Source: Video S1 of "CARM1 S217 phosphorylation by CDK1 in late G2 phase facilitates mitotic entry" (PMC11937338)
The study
The authors use cultured mouse cells to ask what the arginine methyltransferase CARM1 does in the cell cycle and how it relates to the kinase CDK1. They deplete, inhibit or mutate CARM1 and follow growth and division.

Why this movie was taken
It compares dividing cells with and without CARM1 knockdown. The cells are 10T1/2 mouse fibroblasts stably expressing GFP-H2B (green), a histone fusion that labels chromatin, so nuclei and chromosomes are seen but cell outlines are not. Left panel: control siRNA (siCON). Right panel: CARM1 siRNA (siCARM1). Cells were filmed after 72 h of transfection, at 37 °C on a Zeiss Axiovert 200M microscope. The methods give one image every 3 min for 5 h; no clock or scale bar is visible in the frames supplied, and how movie frames map to real time is unsure. A white arrowhead in each panel marks a cell, presumably the one to follow; the paper does not explain it. A fully black panel means no image is shown there.

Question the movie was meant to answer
How does the course and timing of mitosis in the marked cell compare between control and CARM1-depleted cells?

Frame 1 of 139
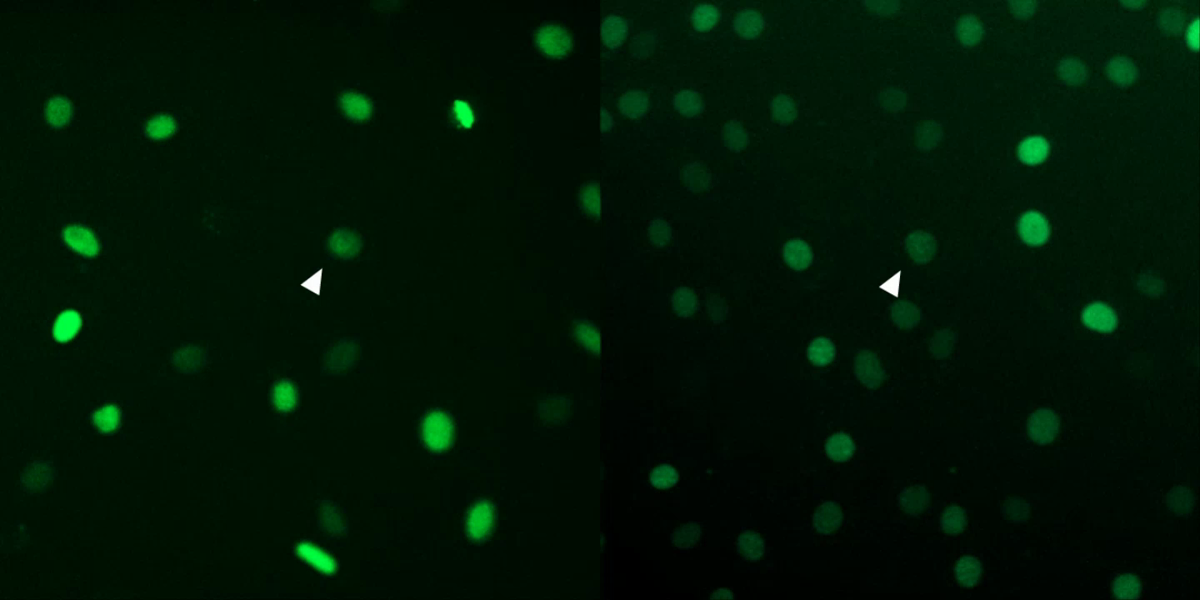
These mouse fibroblasts package their DNA with GFP-H2B, so chromatin compaction serves as the readout of where each cell stands in its cycle. In a normal division, CDK1-cyclin B drives chromosome condensation and nuclear envelope breakdown. Microtubules then align the chromosomes into a plate, and once all kinetochores are attached, APC/C triggers separase-mediated sister separation and cyclin B destruction, letting chromatin decondense into two daughter nuclei. CARM1 is best known for methylating histone H3 and transcriptional coactivators. The experiment asks whether losing it changes when cells enter mitosis or how long each step takes, possibly through CDK1.

Both marked cells still have a single intact, rounded nucleus with a smooth edge and no separate chromosomes, so neither has visibly entered prometaphase. The control nucleus looks slightly more mottled, which could be early condensation or simply the heterochromatin clumps typical of mouse nuclei; late G2 is therefore a guess for both. Elsewhere in the control, one cell has compact, ragged-edged, very bright chromatin, probably a metaphase plate, while the knockdown field shows no clear mitotic figure. One snapshot cannot establish a mitotic rate, and the differing brightness among interphase nuclei probably reflects reporter expression and focus more than DNA content.

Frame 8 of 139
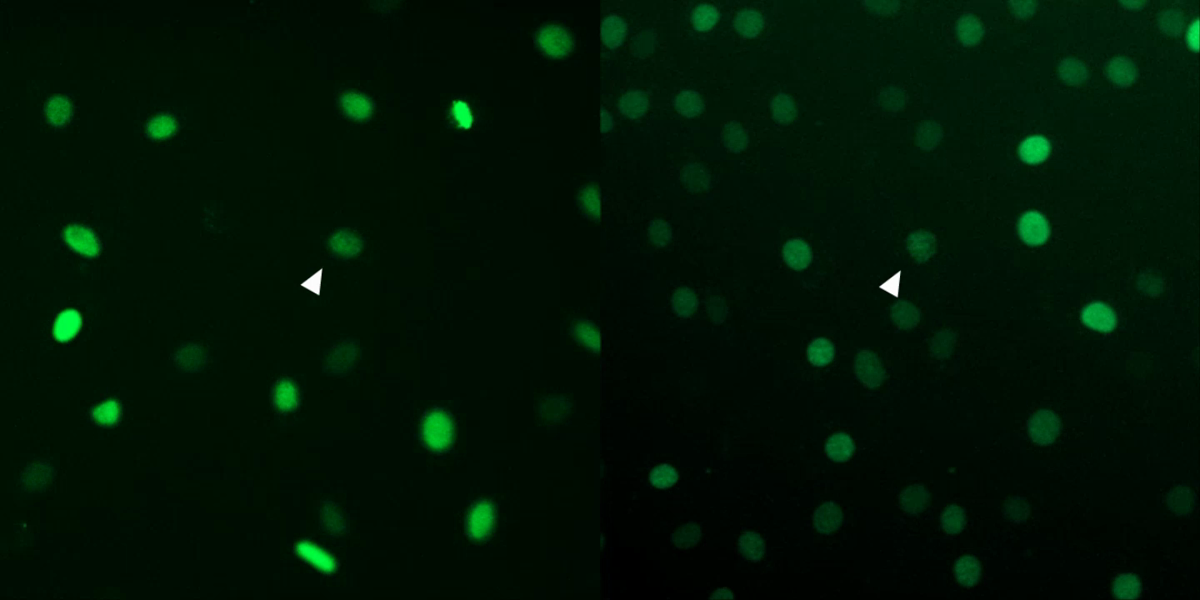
The marked CARM1-depleted cell may be starting to condense its chromatin. Its GFP-H2B has become coarser, with brighter flecks and streaks between darker gaps, while the nucleus keeps its rounded outline. That is what early prophase would look like, when condensin and rising CDK1 activity compact chromosomes inside a still intact envelope. The marked control nucleus is also a little more mottled and slightly more oval, but a small focus shift could do the same, so prophase is tentative in both. Neither has broken down its envelope, so no difference in timing can be read yet.

The unmarked control cell with compact chromatin keeps its ragged plate and has not separated its sisters. If it is in metaphase, APC/C has probably not yet been released, perhaps because some kinetochores remain unattached; a dying cell with condensed chromatin is less likely but not excluded. The other nuclei stay in interphase, with only slight drift and, in one lobed control nucleus, a small change of shape.

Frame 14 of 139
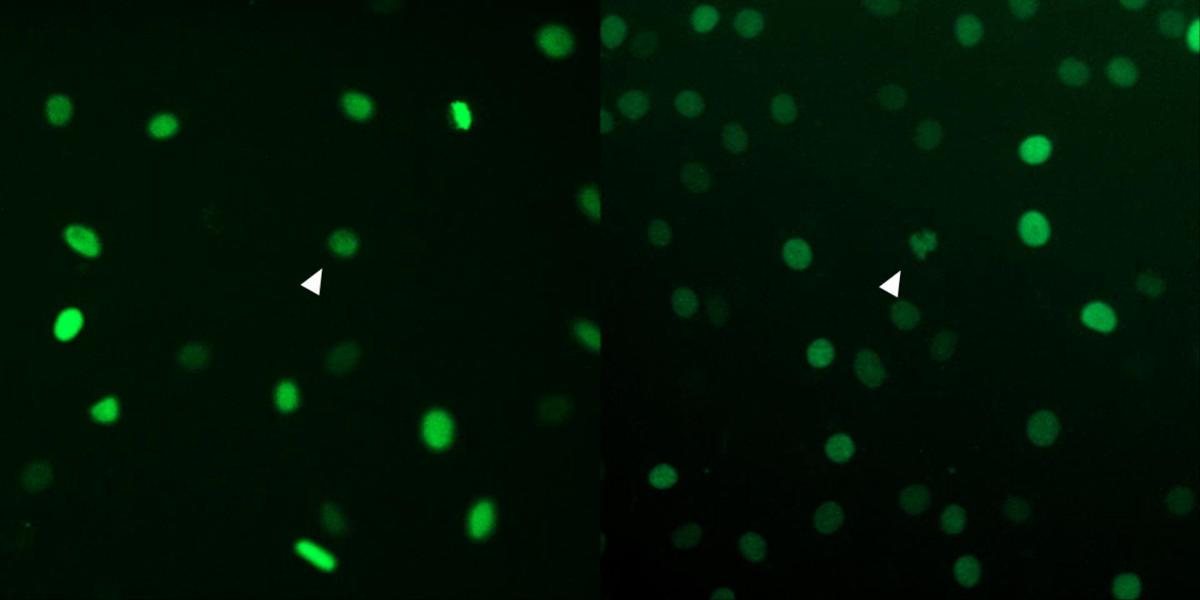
The marked CARM1-depleted cell has entered prometaphase. Its rounded nucleus has given way to a smaller, notched cluster of chromatin clumps, so the nuclear envelope has almost certainly broken down. This confirms the tentative prophase reading. CDK1-cyclin B normally drives this step by phosphorylating lamins and nuclear pore proteins, so depletion has not stopped this cell from reaching it, though some CARM1 may remain. Spindle microtubules are probably now capturing the chromosomes, but no plate has formed.

The marked control nucleus has become smaller and rounder while staying mottled, which supports late prophase, perhaps close to envelope breakdown, but its outline is still continuous. Both changes arrive in one step after several nearly identical frames, probably repeats of one image, so their speed cannot be resolved. The knockdown cell's slight lead does not mean faster mitosis, because the two cells need not have started together.

The unmarked control plate still has not split, so its anaphase has not begun.

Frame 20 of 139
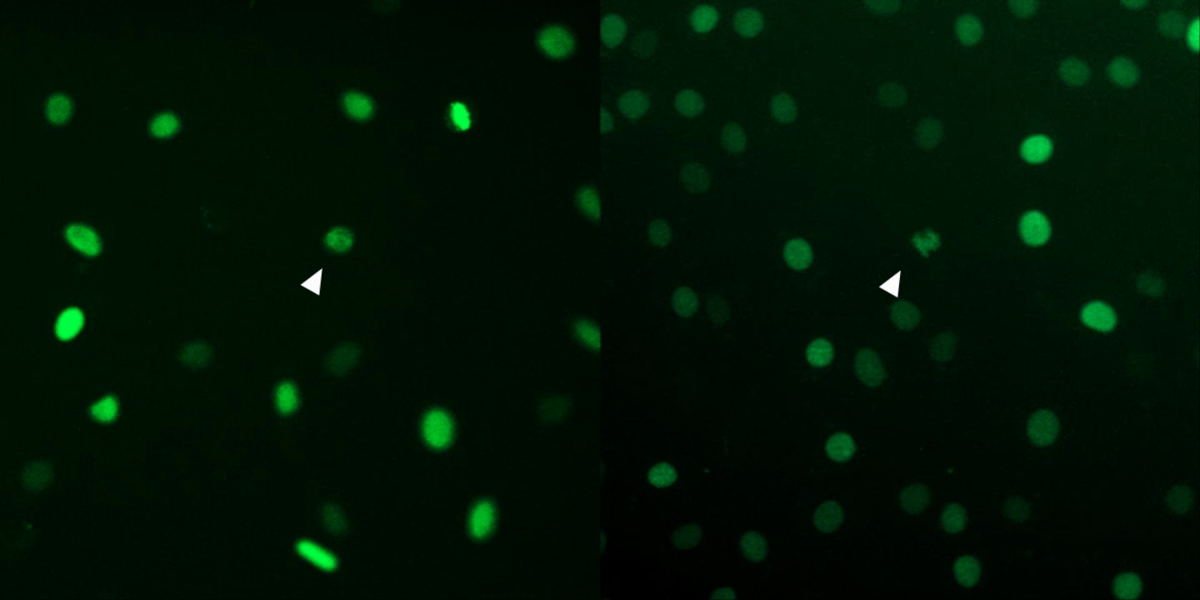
The marked control cell is compacting its chromatin further and is probably at the boundary between late prophase and prometaphase. Its GFP-H2B has drawn into brighter patches around clear dark gaps within a slightly smaller, still roughly round outline. Condensin packing the chromosomes, now under high CDK1 activity, would concentrate the histone like this. Whether the envelope has broken down is unclear, because the reporter marks chromatin and chromosomes can keep a rounded arrangement briefly after lamina disassembly.

The CARM1-depleted cell remains in prometaphase. Its chromosome mass has rearranged into a more jagged cluster with projecting arms, probably as microtubules capture and pull on kinetochores, but no plate has formed. One step without alignment is normal at this stage and is not evidence of delay.

The unmarked control mitotic cell looks slightly more rounded, perhaps because its plate tilted, and its sisters remain together. The movie again held one image before this step, so intermediate movements are unseen.

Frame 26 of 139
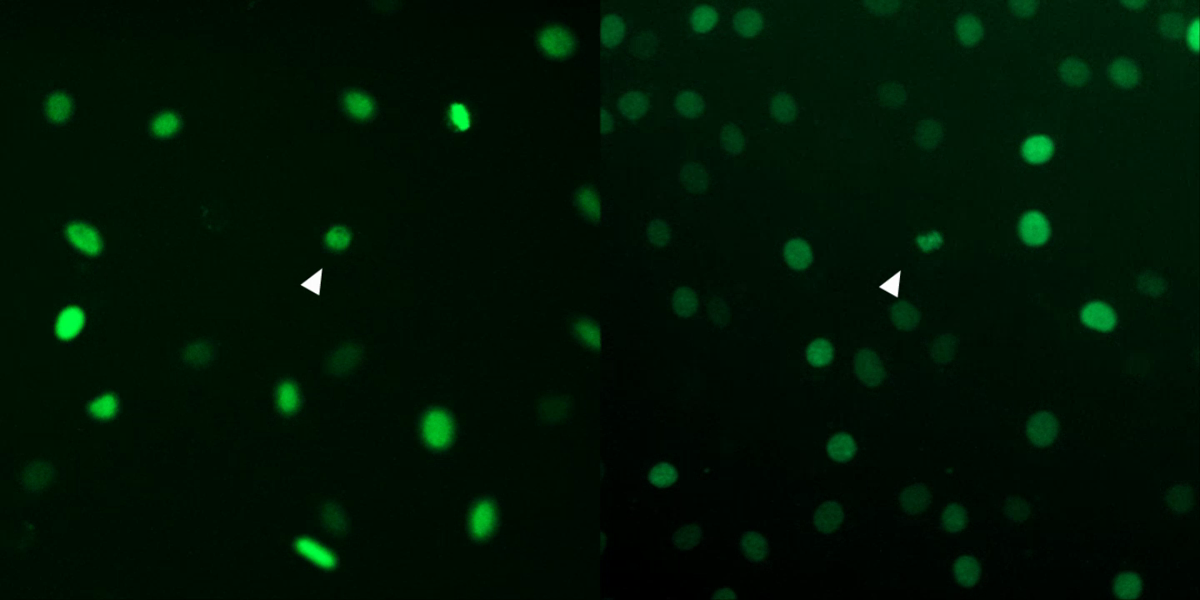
The CARM1-depleted cell is gathering its chromosomes toward the spindle centre. The projecting arms seen before have drawn in, leaving a smaller, brighter, still lumpy cluster that has shifted slightly. This fits congression in prometaphase, when microtubules capture kinetochores and motors such as CENP-E, together with chromosome-arm ejection forces, push and pull chromosomes toward the equator. No clean plate has formed, so the spindle checkpoint is probably still holding back APC/C. Depletion has therefore not visibly blocked chromosome gathering in this cell.

The control cell has contracted its chromatin into a smaller, brighter, rounded mass with fewer clear gaps. Envelope breakdown is now more likely, but without a lamina marker early prometaphase remains an inference. It still trails the knockdown cell by about the same margin.

The unmarked control cell keeps its sisters together in a slightly broader, notched mass, perhaps from spindle rotation. If each held image is one 3 min acquisition, the knockdown cell has spent only about 6 min in visible prometaphase, which is too short to suggest a delay.

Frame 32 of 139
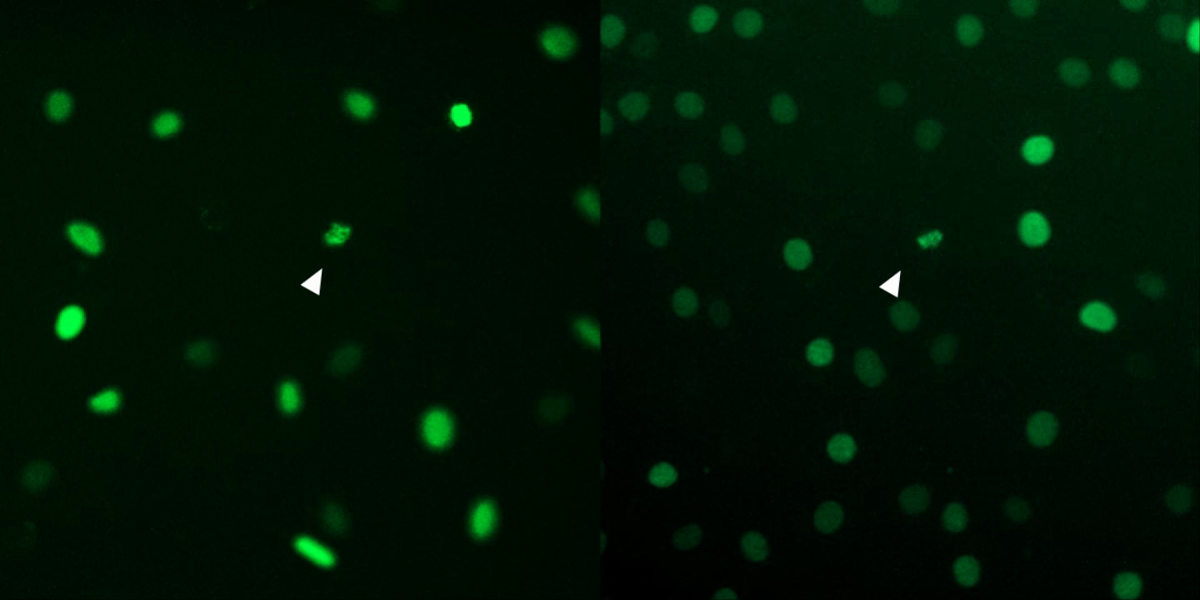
The control cell has now clearly entered prometaphase. Its rounded chromatin mass has broken into a ragged cluster of separate bright clumps with an irregular edge, so the envelope has almost certainly gone and spindle microtubules are probably pulling on kinetochores. The rounded mass in the last note was therefore more likely late prophase or the moment of breakdown. The control reaches this configuration about three image steps after the knockdown cell, or roughly 9 min if each step is 3 min. That lag reflects when each cell entered mitosis, not how long its stages last.

The CARM1-depleted cell is flattening its chromosomes into a short, still lumpy bar, which suggests congression toward a metaphase plate seen nearly edge-on. Chromosome alignment is thus progressing despite the depletion, though some kinetochores may still be unattached.

The unmarked control cell has become more compact and rounded without separating its sisters. A plate turning in the spindle could explain this, but prolonged arrest or death remains possible.

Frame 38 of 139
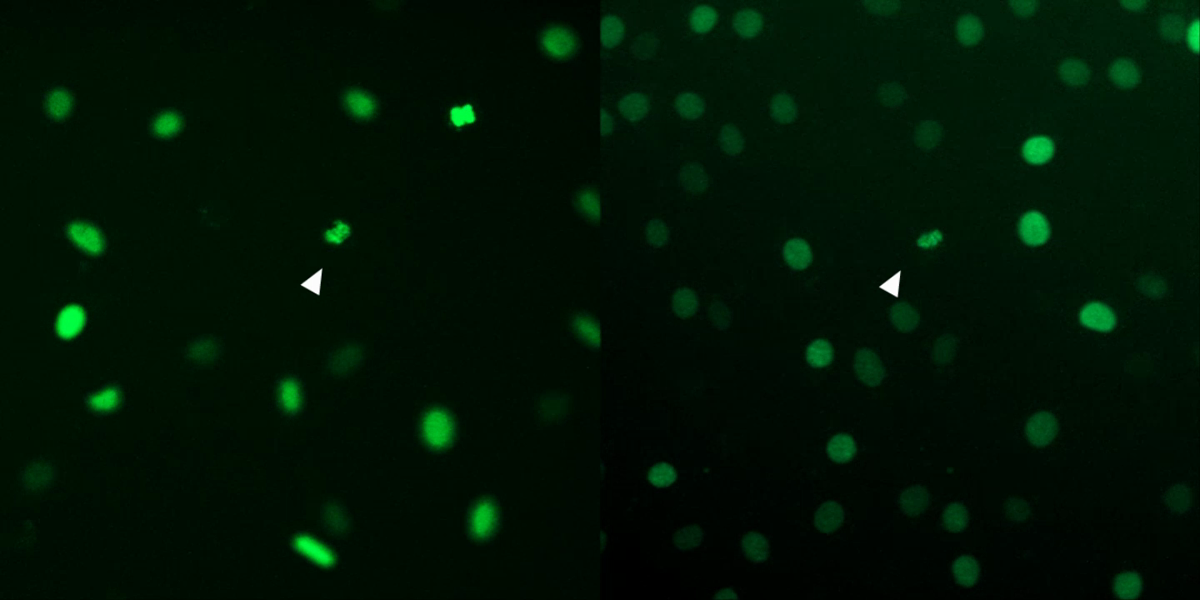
The unmarked control cell has probably just entered anaphase. Its compact chromatin has opened into two broad lobes still touching at a narrow waist, as expected when APC/C releases separase to cleave cohesin and kinetochore microtubules begin drawing the sisters apart. This makes the earlier suggestion of a dying or arrested cell much less likely, though a clear gap between the two sets is still needed to confirm it.

The marked CARM1-depleted cell has not yet settled its chromosomes into a tight plate. The short, clumpy bar keeps almost the same length and width, so congression made no visible progress in this step, perhaps because some chromosomes are still oscillating or not yet attached to both poles. Its metaphase reading stays tentative. It has spent about 12 min in visible mitosis if each image step is 3 min, still unremarkable.

The marked control cell remains in prometaphase, its chromosome clumps rearranging without forming a plate, probably as kinetochores continue to capture microtubules.

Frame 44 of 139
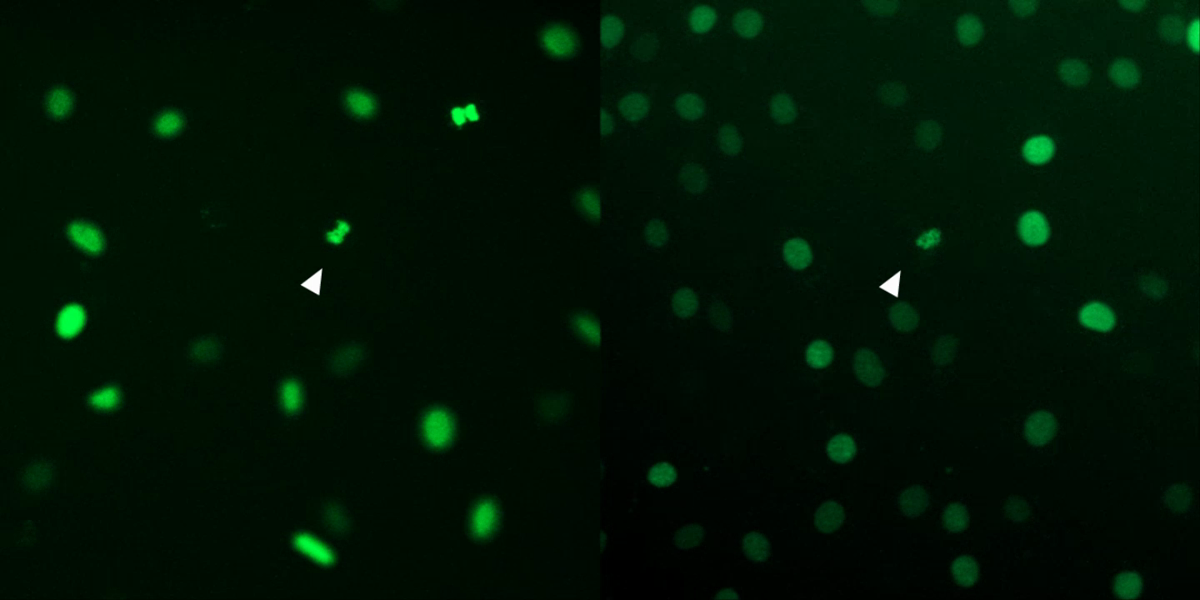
The unmarked control cell is now in clear anaphase. Its two lobes have moved apart into two bright chromatin masses with at most a thin bridge between them, as kinetochore fibres shorten and the spindle elongates once cohesin is cleaved. This confirms the earlier tentative reading and shows that control cells here can satisfy the spindle checkpoint.

The marked control cell is gathering its chromosomes toward the equator. Its ragged cluster has narrowed into a denser, waisted bar, probably a forming metaphase plate with some chromosomes still off the midline.

The marked CARM1-depleted cell has instead loosened again into a clumpy oval with dark gaps, so its earlier bar was not a lasting plate. Unattached or oscillating chromosomes could explain this, as could a plate tilting in view. At 3 min per image step it is about 15 min past visible prometaphase onset, against about 6 min for the control. That hints at slower alignment, but one pair of cells cannot establish a delay.

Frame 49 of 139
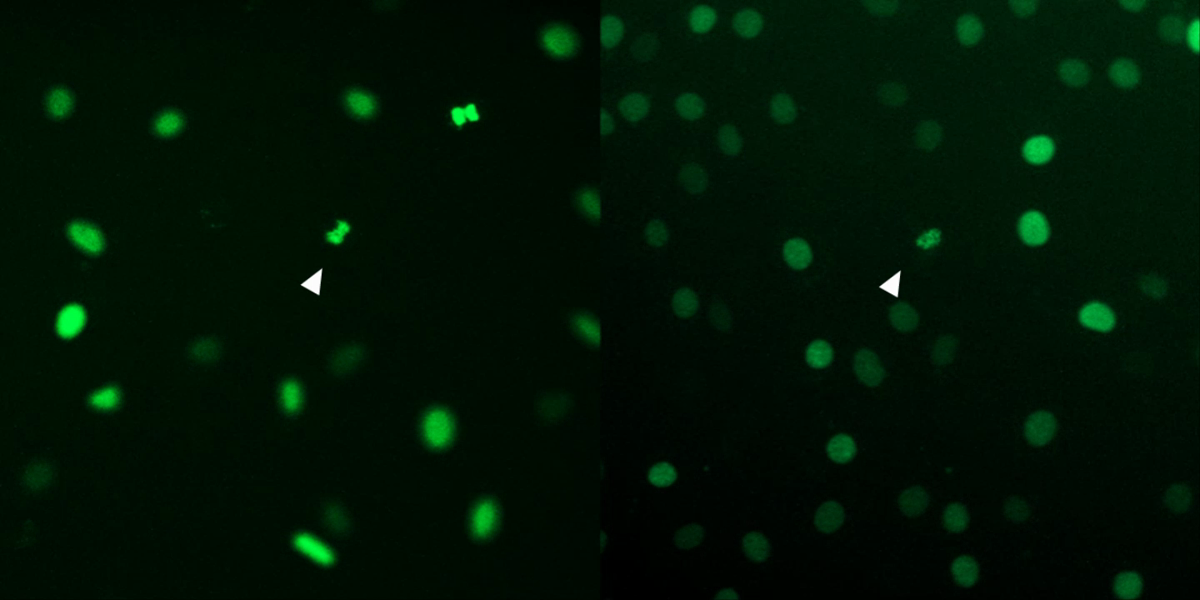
None of the cells visibly advanced over this interval. The marked control cell keeps its dense, waisted chromosome bar, the CARM1-depleted cell keeps its loose, clumpy oval, and the unmarked control cell keeps its sister masses at the same spacing.

The anaphase cell shows how to read this stillness. In other mammalian cells, separating sisters move at roughly a micrometre per minute and do not normally pause midway, so an unchanged gap most likely means that a single acquisition is being held, not that the spindles have stalled. The interval therefore adds no evidence of checkpoint arrest in either marked cell, and the estimates of time since prometaphase onset stay at about 15 min for the knockdown and 6 min for the control.

The possible slower alignment after CARM1 depletion is neither strengthened nor weakened. The next real change should show whether the control bar matures into a plate and whether the knockdown cell's chromosomes regather.

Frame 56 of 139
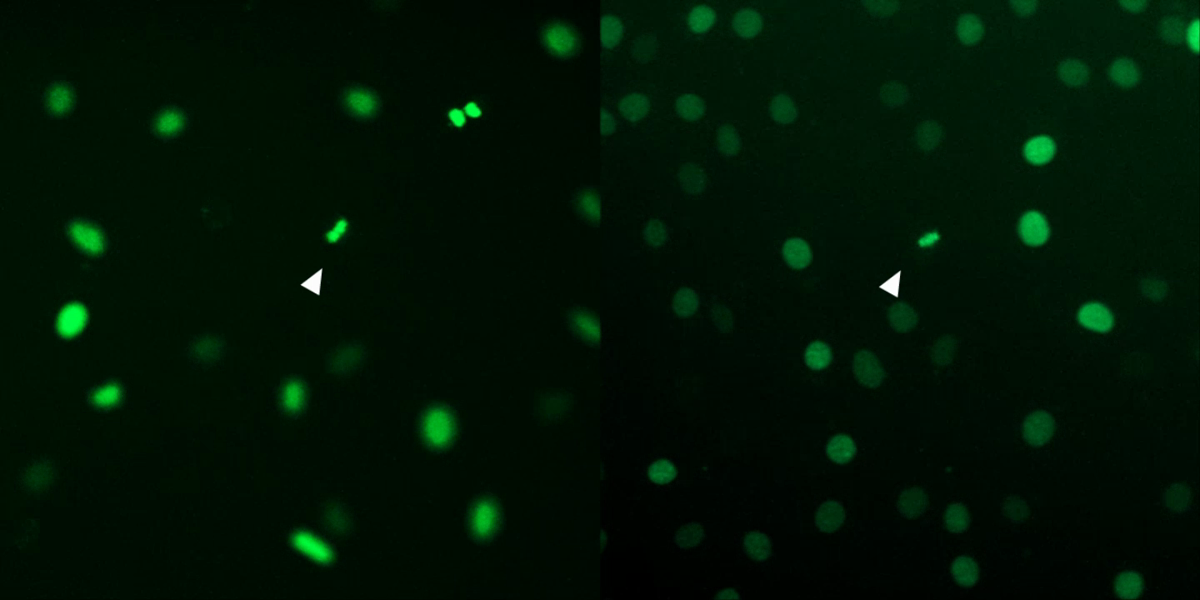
The marked CARM1-depleted cell has now pulled its chromosomes into a narrow, dense bar, most likely a metaphase plate seen edge-on. The loose oval persisted through one image step and then tightened in the next, as expected when kinetochores on sister chromatids become attached to opposite poles and balanced forces hold them at the equator. CARM1 depletion therefore has not prevented congression here, although this cell's earlier bar did not last.

The marked control cell has lost its ragged edges and narrowed to a compact plate, with no sister separation yet. At 3 min per step, the knockdown cell is about 21 min past visible prometaphase onset and the control about 12 min. Slower alignment after depletion is a little better supported, but plate tilt and cell-to-cell variation remain alternatives.

The unmarked control cell's sister chromatin sets have moved further apart and become smaller and rounder, consistent with later anaphase. Its earlier pause thus fits a held image, not a stalled spindle.

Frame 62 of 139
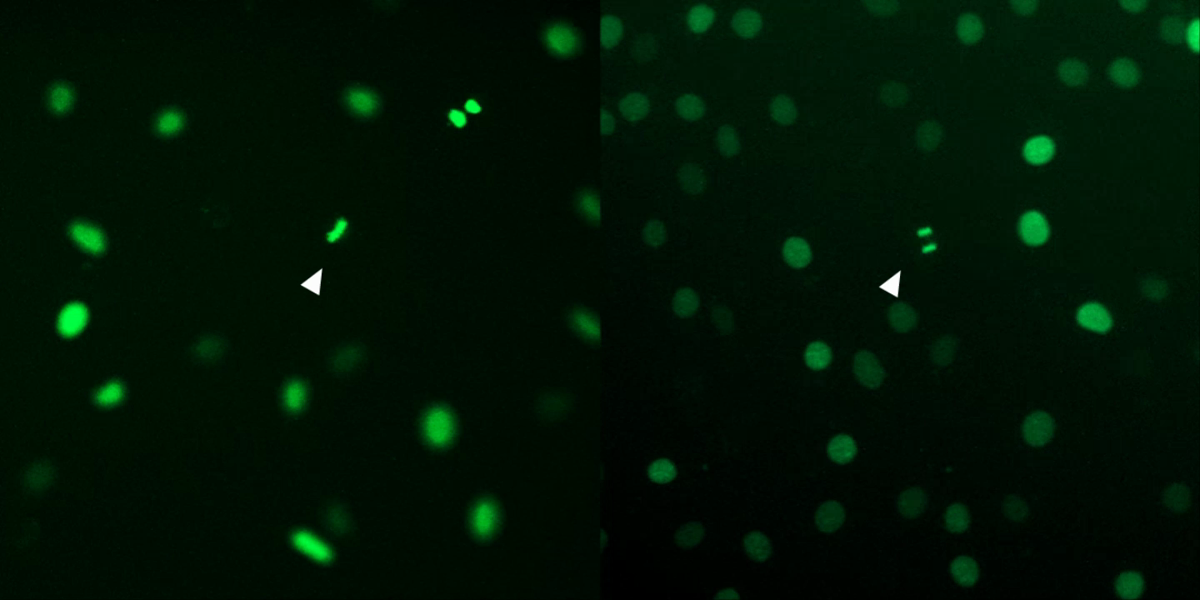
The marked CARM1-depleted cell has entered anaphase. Its plate has split within one image step into two thin, parallel bars with a clear gap, moving apart at right angles to the former plate, which confirms the edge-on metaphase reading. APC/C has therefore probably been released from the spindle checkpoint, letting separase cleave cohesin while cyclin B destruction lowers CDK1 activity. No lagging chromosome is visible, but a faint, narrow haze of GFP-H2B crosses the gap, so complete sister resolution cannot be claimed. Depletion has not blocked alignment or the main separation in this cell.

At 3 min per step, anaphase came about 24 min after visible prometaphase onset and within one step of the tight plate. That duration is ordinary for mammalian cells, which weakens the idea of a marked mitotic delay. The marked control cell still holds its plate, now smoother and slightly curved, about 15 min after its own onset, so the two durations cannot yet be compared.

The unmarked control cell's sister sets have separated slightly further, consistent with late anaphase.

